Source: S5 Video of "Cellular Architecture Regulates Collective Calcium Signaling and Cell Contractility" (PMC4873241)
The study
The authors grow human umbilical vein endothelial cells (HUVEC) in different arrangements (single cells, monolayers, micropatterned lines and hexagons, and self-assembled capillary-like networks) and test how the arrangement relates to calcium signalling, the actin cytoskeleton and contraction after histamine.

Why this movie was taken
It is the vehicle control for a companion movie in which a similar network receives 5 µM histamine. Cells were seeded on gelled Matrigel, where they form capillary-like networks of strands meeting at nodes; networks were imaged from about 8 h after seeding. Here only Hanks balanced salt solution (HBSS) is given. Single panel, greyscale, no printed clock or scale bar. The caption says fluorescence, but the frames look like transmitted light, so no marker should be assumed. Field of view 860 by 688 µm; 250 s in total. The caption gives 5 frames per second, but the file has 50 frames, so about 5 s per frame is likely. The exact time of HBSS addition is not stated.

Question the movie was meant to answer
What, if anything, happens to the shape, area and cell positions of the network over about 4 min with buffer alone?

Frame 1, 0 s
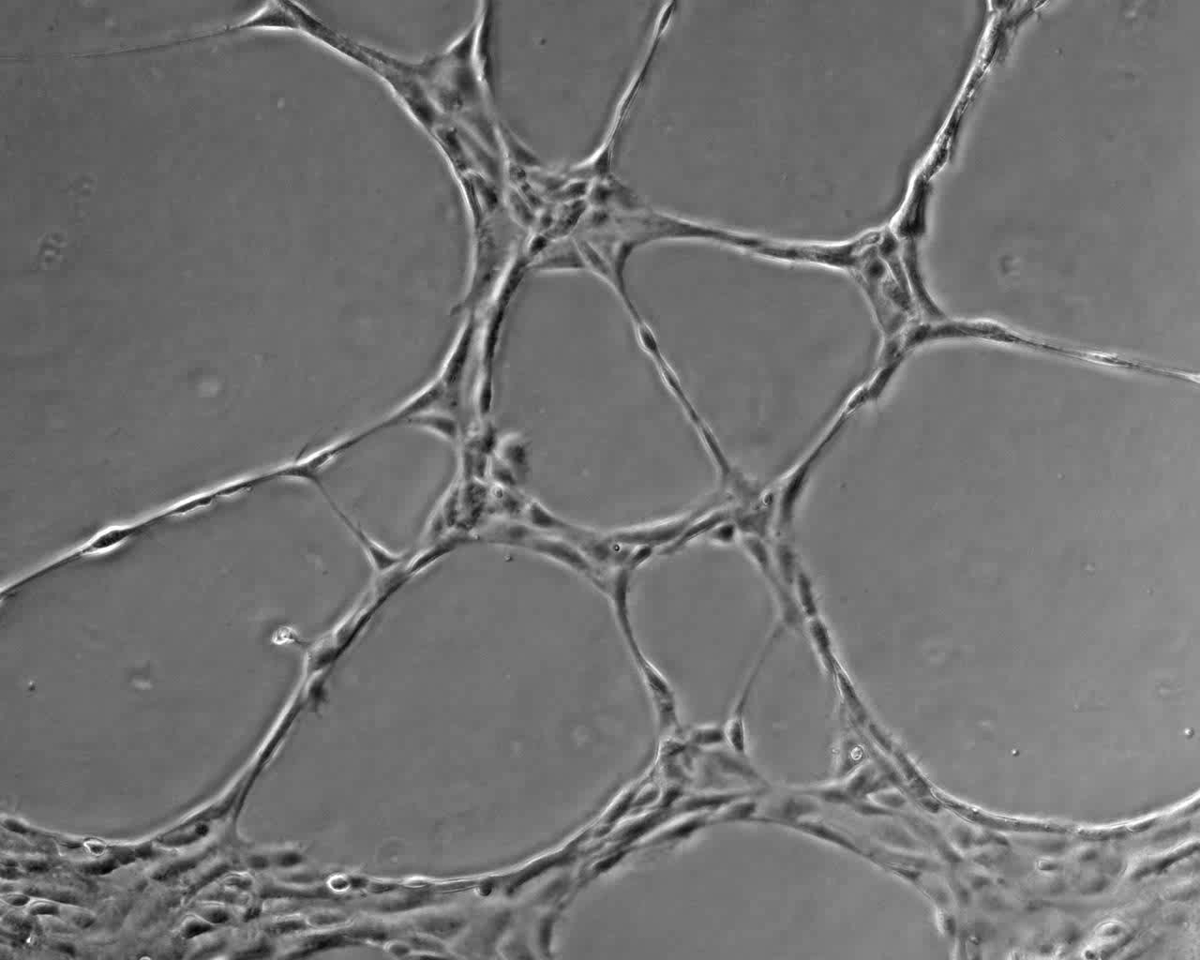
The endothelial cells have assembled into a connected, load-bearing network on Matrigel: elongated cells joined end to end or side by side form strands, and the strands meet at crowded nodes. Such cords are known to form as HUVECs pull on the compliant gel and on each other, with actomyosin tension passed through cell-cell junctions and matrix adhesions. Histamine, in other endothelial work, acts through H1 receptors to raise calcium and activate myosin through myosin light-chain kinase and Rho kinase, so a network like this could shorten or shift. Here only buffer is given, which tests whether fluid addition, or the network's own baseline tension and remodelling, moves it without that signal.

At the start the network is intact and probably under steady tension. The thin bridges, some apparently only one cell wide with the cell body as a swelling, run straight between nodes, while the thicker multicellular cords and the broad band of cells below bow inward around open, cell-free gel, as expected of cohesive tissue under tension. Nearly all cells are spread or elongated; only a few small, rounded, refractile bodies, possibly detached or dying cells, sit on the strands. Contrast is optical, so calcium and actin cannot be read, and one frame cannot show whether the HBSS has arrived.

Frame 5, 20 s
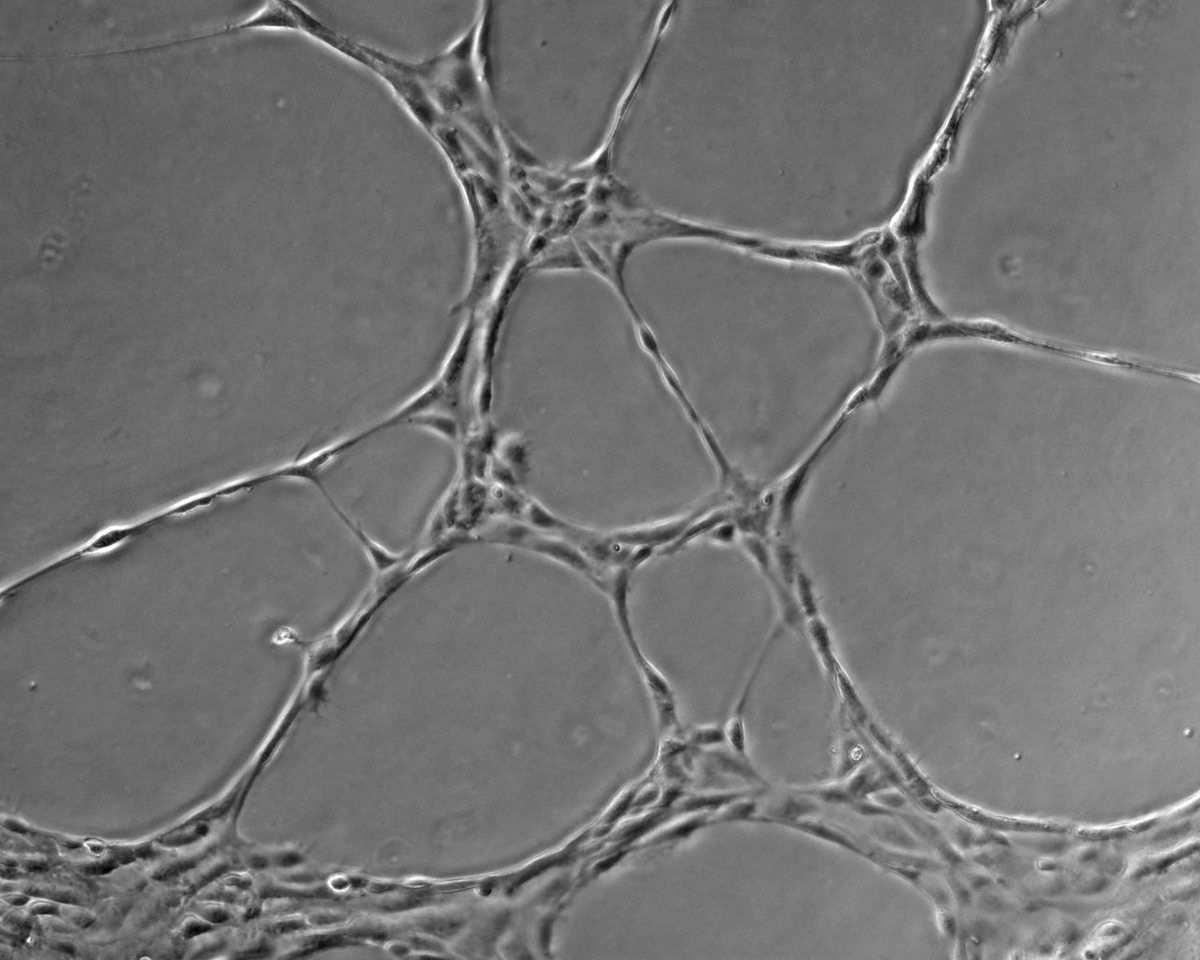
The network holds its shape over these 20 s. Every node, cord and one-cell-wide bridge keeps its place and length to within a few tenths of a micrometre, the cord bordering the large open gel area at the right keeps the same curve, and no cell visibly rounds up, detaches or pulls a neighbour. The shading over bare gel also stays steady, so nothing suggests that fluid is being added just now.

Stillness does not mean the cells are slack: the straight bridges and inward-bowed edges persist, as expected if actomyosin pull is balanced by cell-cell junctions, gel adhesions and the gel's elastic resistance. Any ongoing actin turnover or myosin cycling is producing no net shortening that can be seen here. In related Matrigel cultures the cell-gel layer behaves elastically over minutes and yields only over hours [PMC6834294], so 20 s is short for baseline drift, whereas a triggered contraction could begin within tens of seconds. Because the time of HBSS addition is unknown, this may be pre-addition baseline and cannot yet show that the cells ignore the buffer.

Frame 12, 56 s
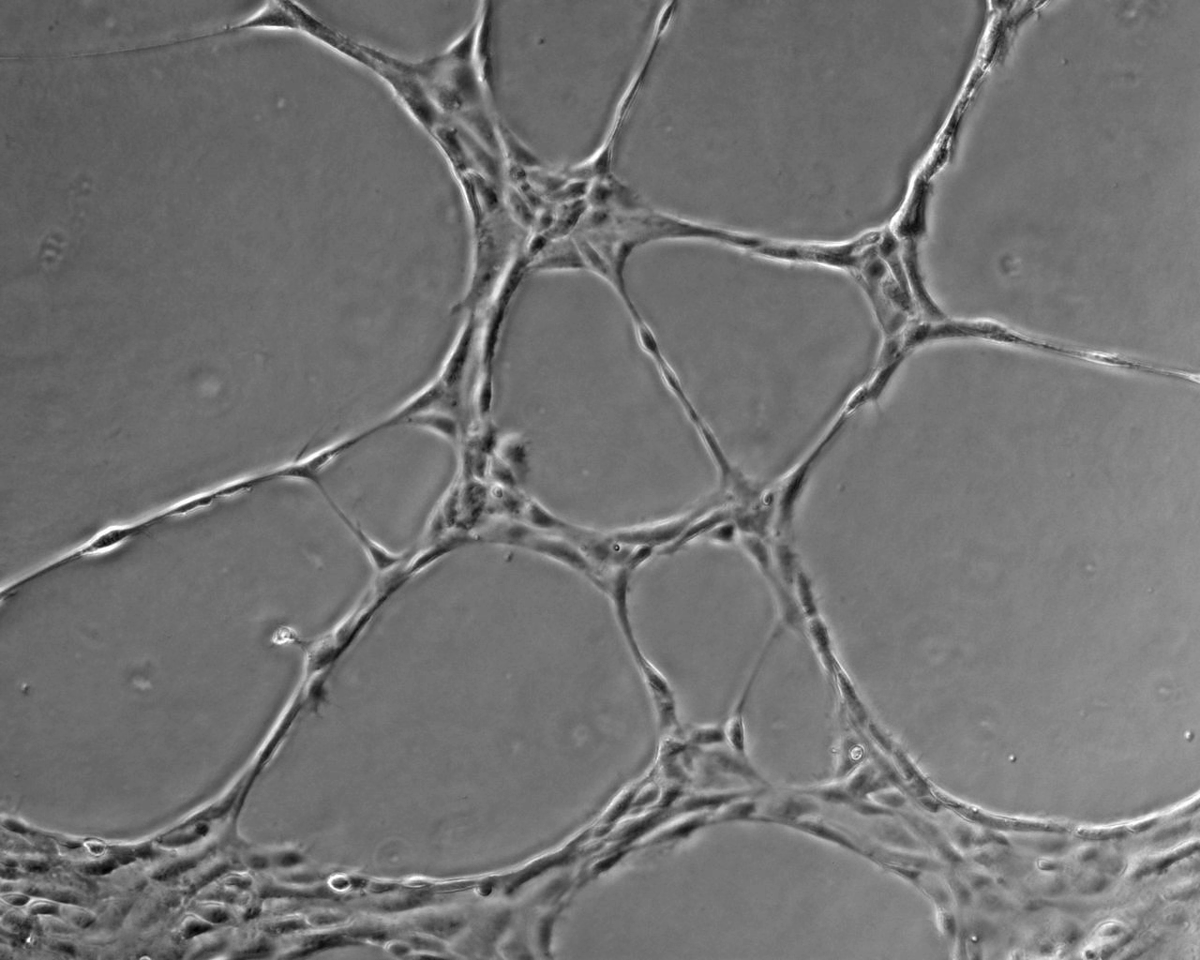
The network stays in mechanical balance, now with no net contraction or relaxation in nearly a minute. The roughly 170 µm bridge between the crowded upper node and the node below it keeps its length, and the cell-body swelling along it stays put. The neighbouring triangular node neither tightens nor spreads, and the nodes move by less than half a micrometre, much of it shared with the gel itself. Because the thinnest strands would probably give way first to an imbalance between neighbouring nodes, their constancy suggests that pull is matched across the network, not just within the thick cords.

A few loose specks over the cell-free gel wander by several micrometres while the cells do not. They wander independently, as diffusing particles would, so they need no flow to explain them. In the paper's histamine recording, by contrast, what appear to be two of these specks jump together by more than 100 µm in one frame step, as the background shading reverses. No such sweep occurs here, so there is no sign of buffer being pipetted in during this interval. The lack of response fits the absence of a contractile trigger, but slow remodelling would still be too small to see.

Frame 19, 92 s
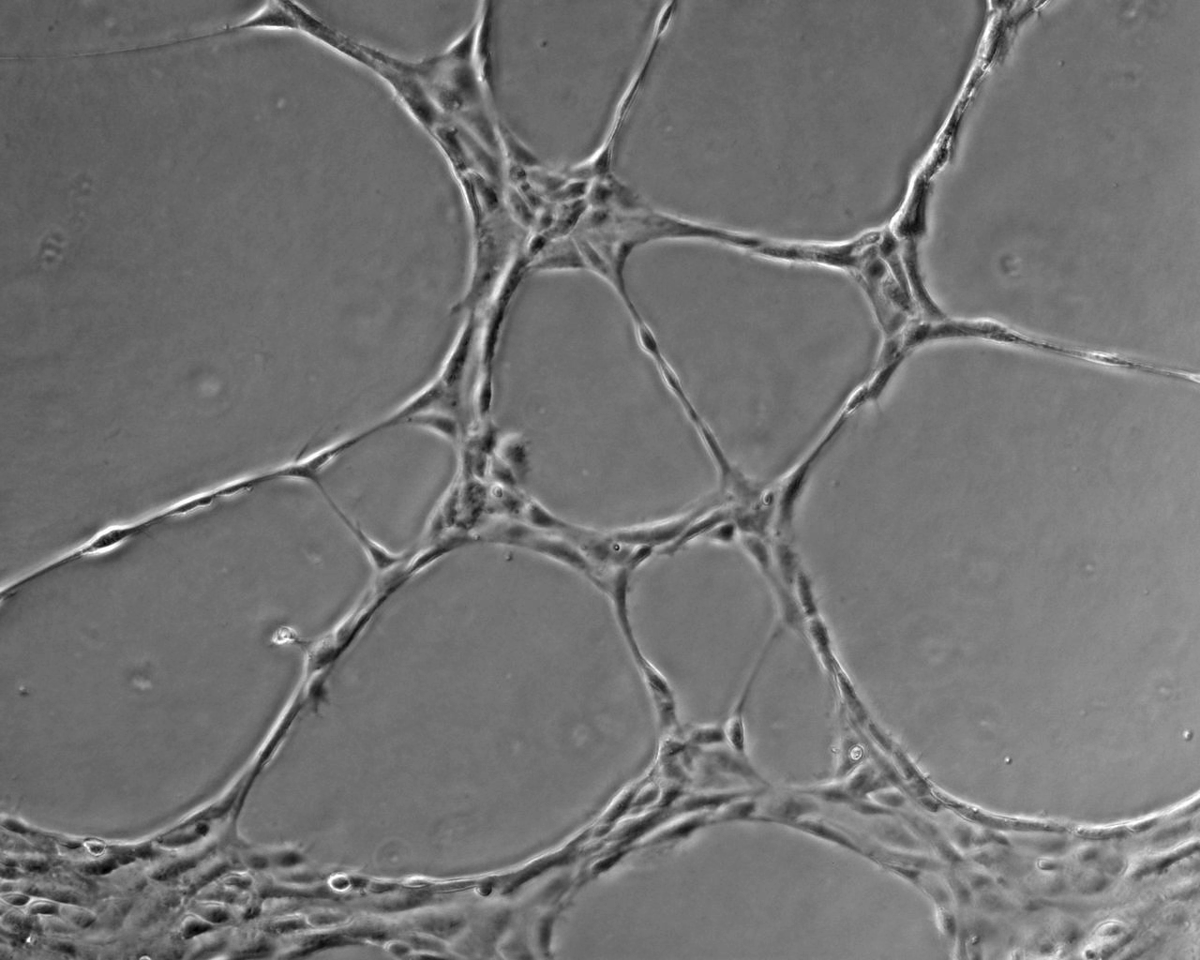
The network stays at rest, with its cells neither shortening, spreading nor exchanging places, so about a minute and a half has now passed without net contraction. The most delicate link is the fine cell process running from the small triangular cell on the lower cell band up to the cord that descends from the lower node. It stays straight and attached at both ends, whereas a pull from either side would probably stretch or detach it, and slackening would probably bow it. The slender strand beside it also keeps its gentle bend, and the open gel areas keep their outlines.

This steadiness supports balanced baseline tension, probably with actomyosin turnover that produces no net shortening. Loose specks over the gel still wander a few micrometres, each on its own path, which suits diffusion rather than a flush of fluid. The HBSS therefore still cannot be timed, and slow remodelling would be barely detectable over so short a time.

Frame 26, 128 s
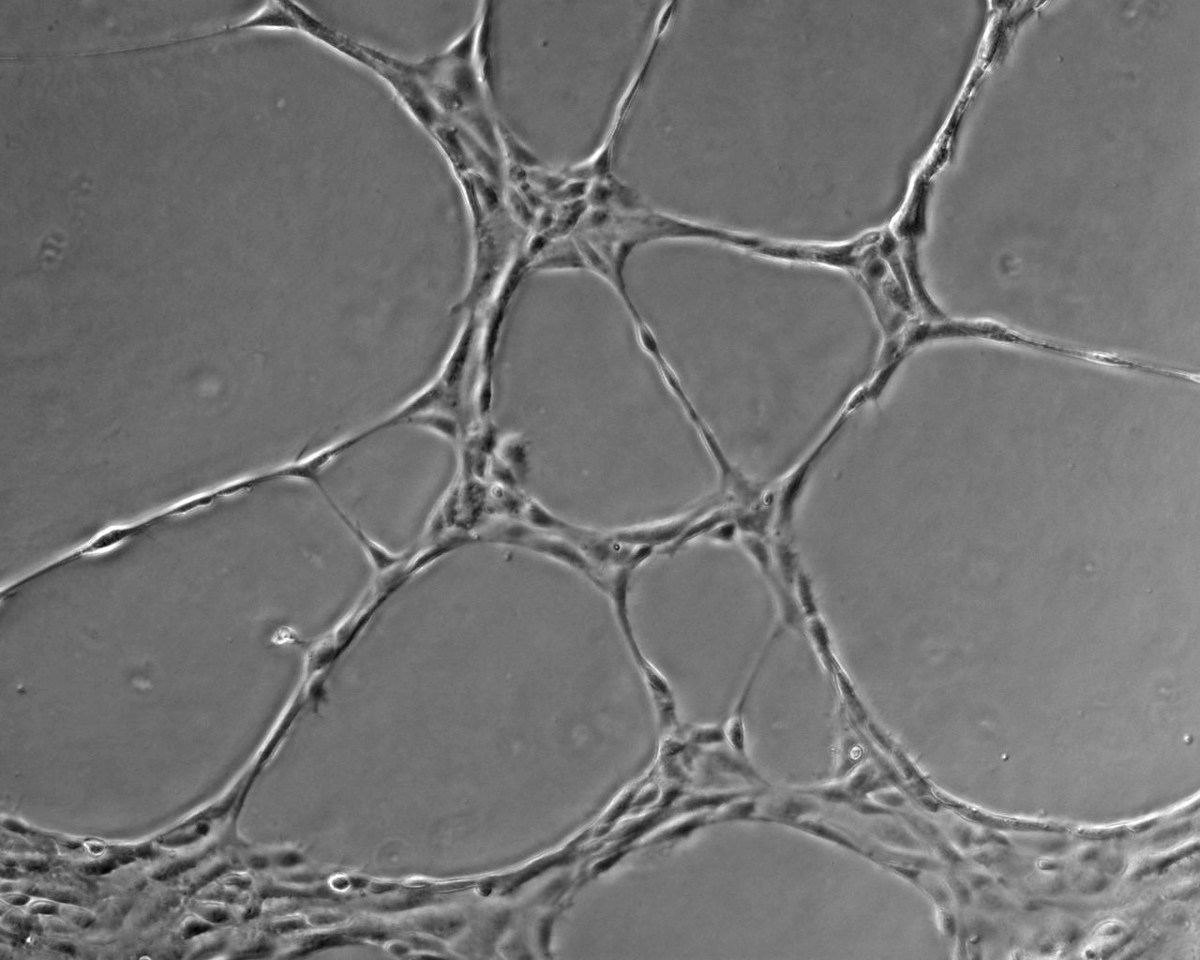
The network is still in mechanical balance past the two-minute mark, with no contraction that builds up across it and none that comes and goes within the interval. The three cords joining the upper, triangular and lower nodes keep their lengths to within a few tenths of a percent, and the cell-body swelling on the central bridge does not slide along it. The rounded cells beside the left-hand node stay clumped and attached, so there is no sign of cells rounding up or letting go.

One part is slowly creeping. The cell sheet bordering the lowest gel opening is being drawn back from that opening toward the rest of the network, and its rim has moved about 0.6 µm relative to the gel since the start. This steady, local retreat is probably baseline remodelling: in related Matrigel cultures contractile cells widen the holes between them over hours [PMC6834294]. Slow migration of the sheet or yielding of the gel would look the same.

Any asynchronous actomyosin pulses in individual cells are too small, or too well resisted by neighbours and gel, to move a node visibly. In other endothelial cells, histamine raises calcium rapidly and junction tension within 3 min [PMC6125323], so the absence of a network-wide pull fits the absence of that signal. Loose specks still wander only a few micrometres, which leaves the timing of the HBSS open.

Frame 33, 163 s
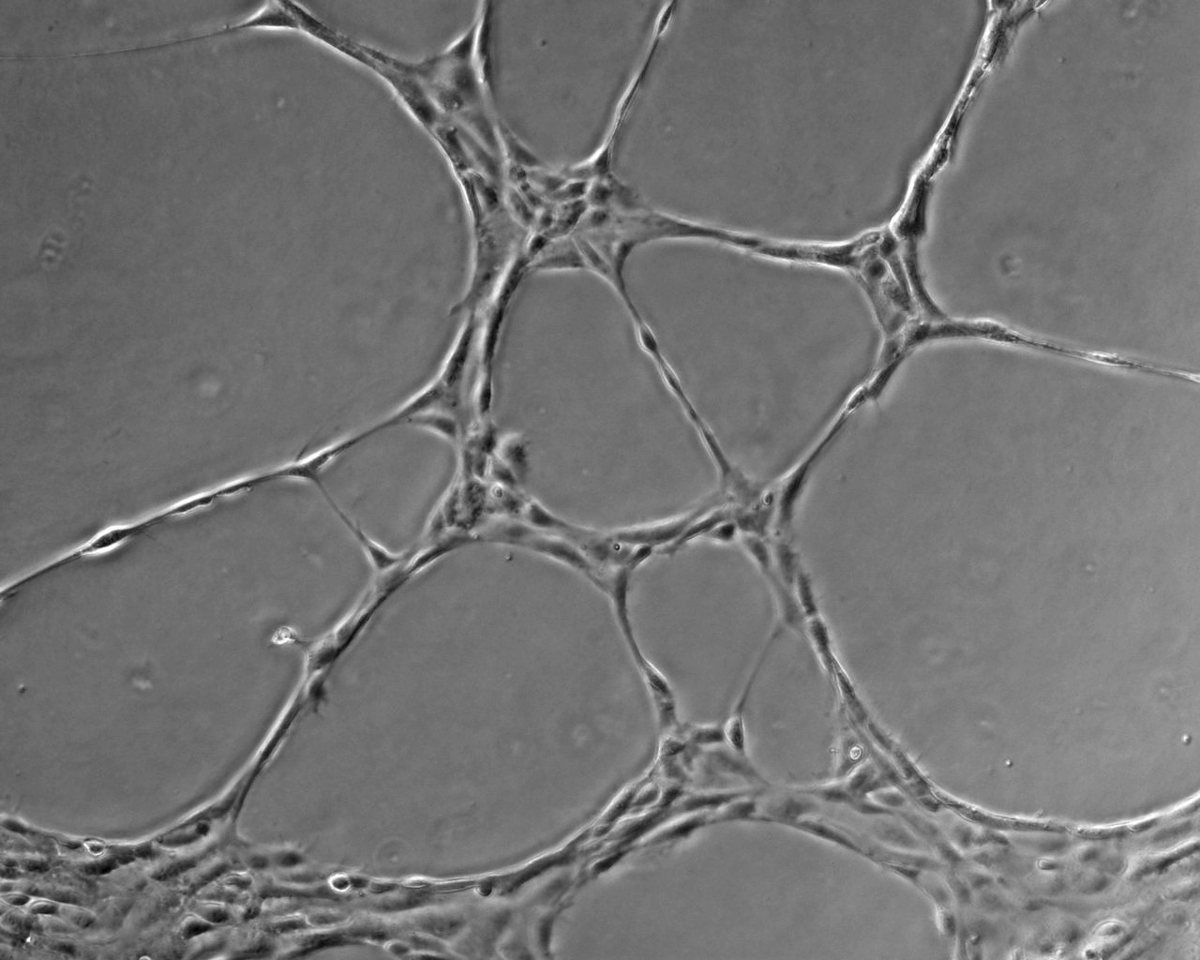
The network still neither contracts nor relaxes, and after more than two and a half minutes its cells hold their positions and spread shapes. The short side spikes on the cord descending to the lower cell band, and those just below the triangular node, also keep their form. The cells therefore show no clear protrusion into the bare gel or retraction from it, although fine ruffling or filopodial turnover could be missed at this magnification.

The thin cross-link between the long left-hand strand and the neighbouring cord stays straight and attached at both ends, so neither side is gaining on the other. This again fits matched baseline tension, with junctions and gel adhesions probably holding while actomyosin turns over beneath them. One loose speck over the right-hand gel shifts by only a few micrometres, so the HBSS still cannot be timed. The absence of movement gives no direct reading of calcium or myosin activity.

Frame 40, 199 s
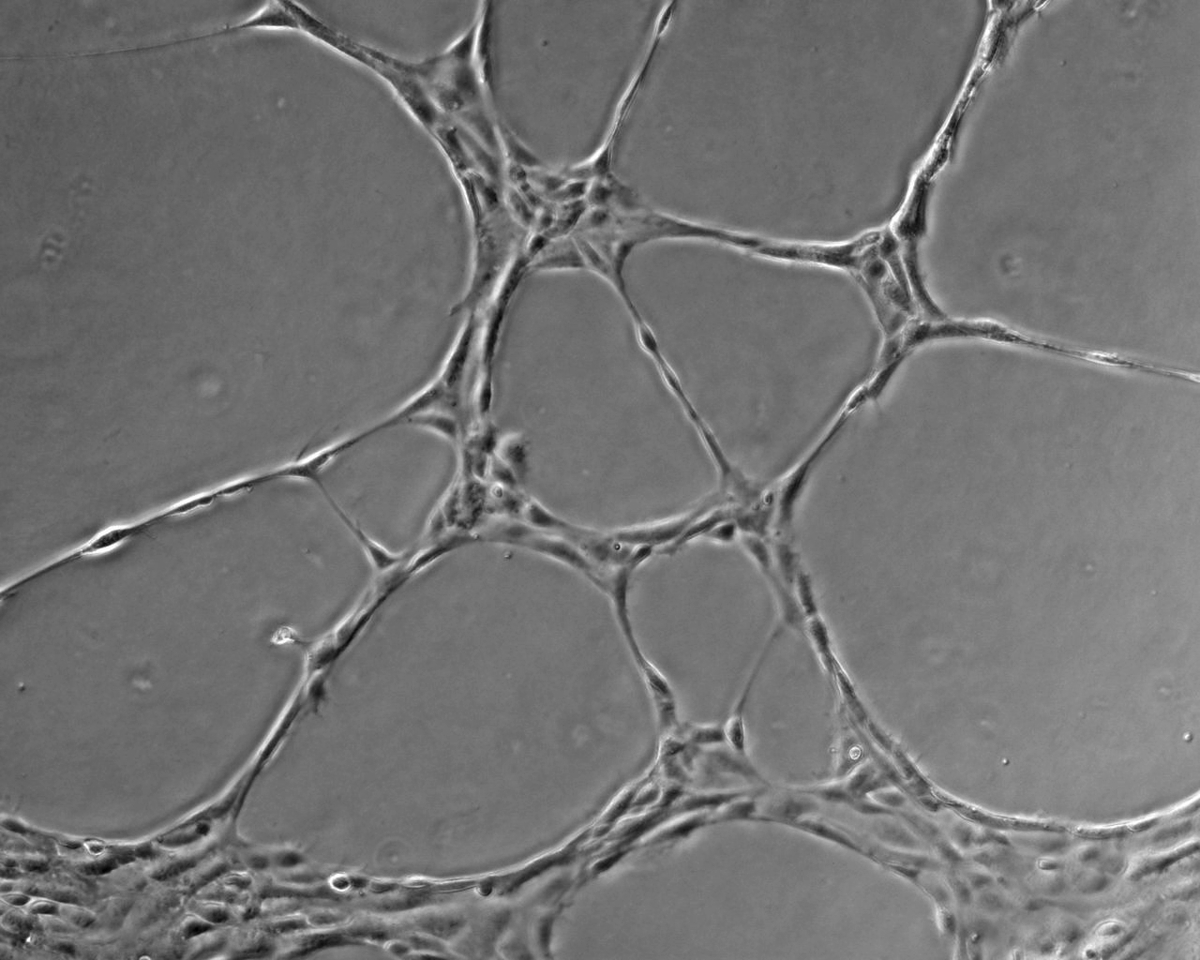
Most of the network stays at mechanical rest past three minutes, with no cord shortening visibly and no cell rounding up or letting go. The three-way junction where a cord branches down from the arched cord between the left-hand and lower nodes keeps its angles. Because a junction settles where its pulls and gel anchorage cancel, a change in one arm alone would probably tilt or shift it, so the balance among the three arms seems unchanged.

An even rise in tension everywhere could leave such angles intact, but on a compliant gel it would probably deepen the inward bow of the cord edges, and nearly all the gel openings keep their area to within 1%. The exception is the lowest opening, which has widened by about 1% as the cell sheet along its rim continues its slow retreat, now about 1 µm. Because the retreat stays local and steady, it looks like baseline remodelling rather than a response that switched on. A small isometric rise, with myosin pulling harder against unyielding anchorage, cannot be excluded. The ragged-edged cell clump beside the left-hand node also keeps its outline. Loose specks again move only a few micrometres at most, so the HBSS remains undated.

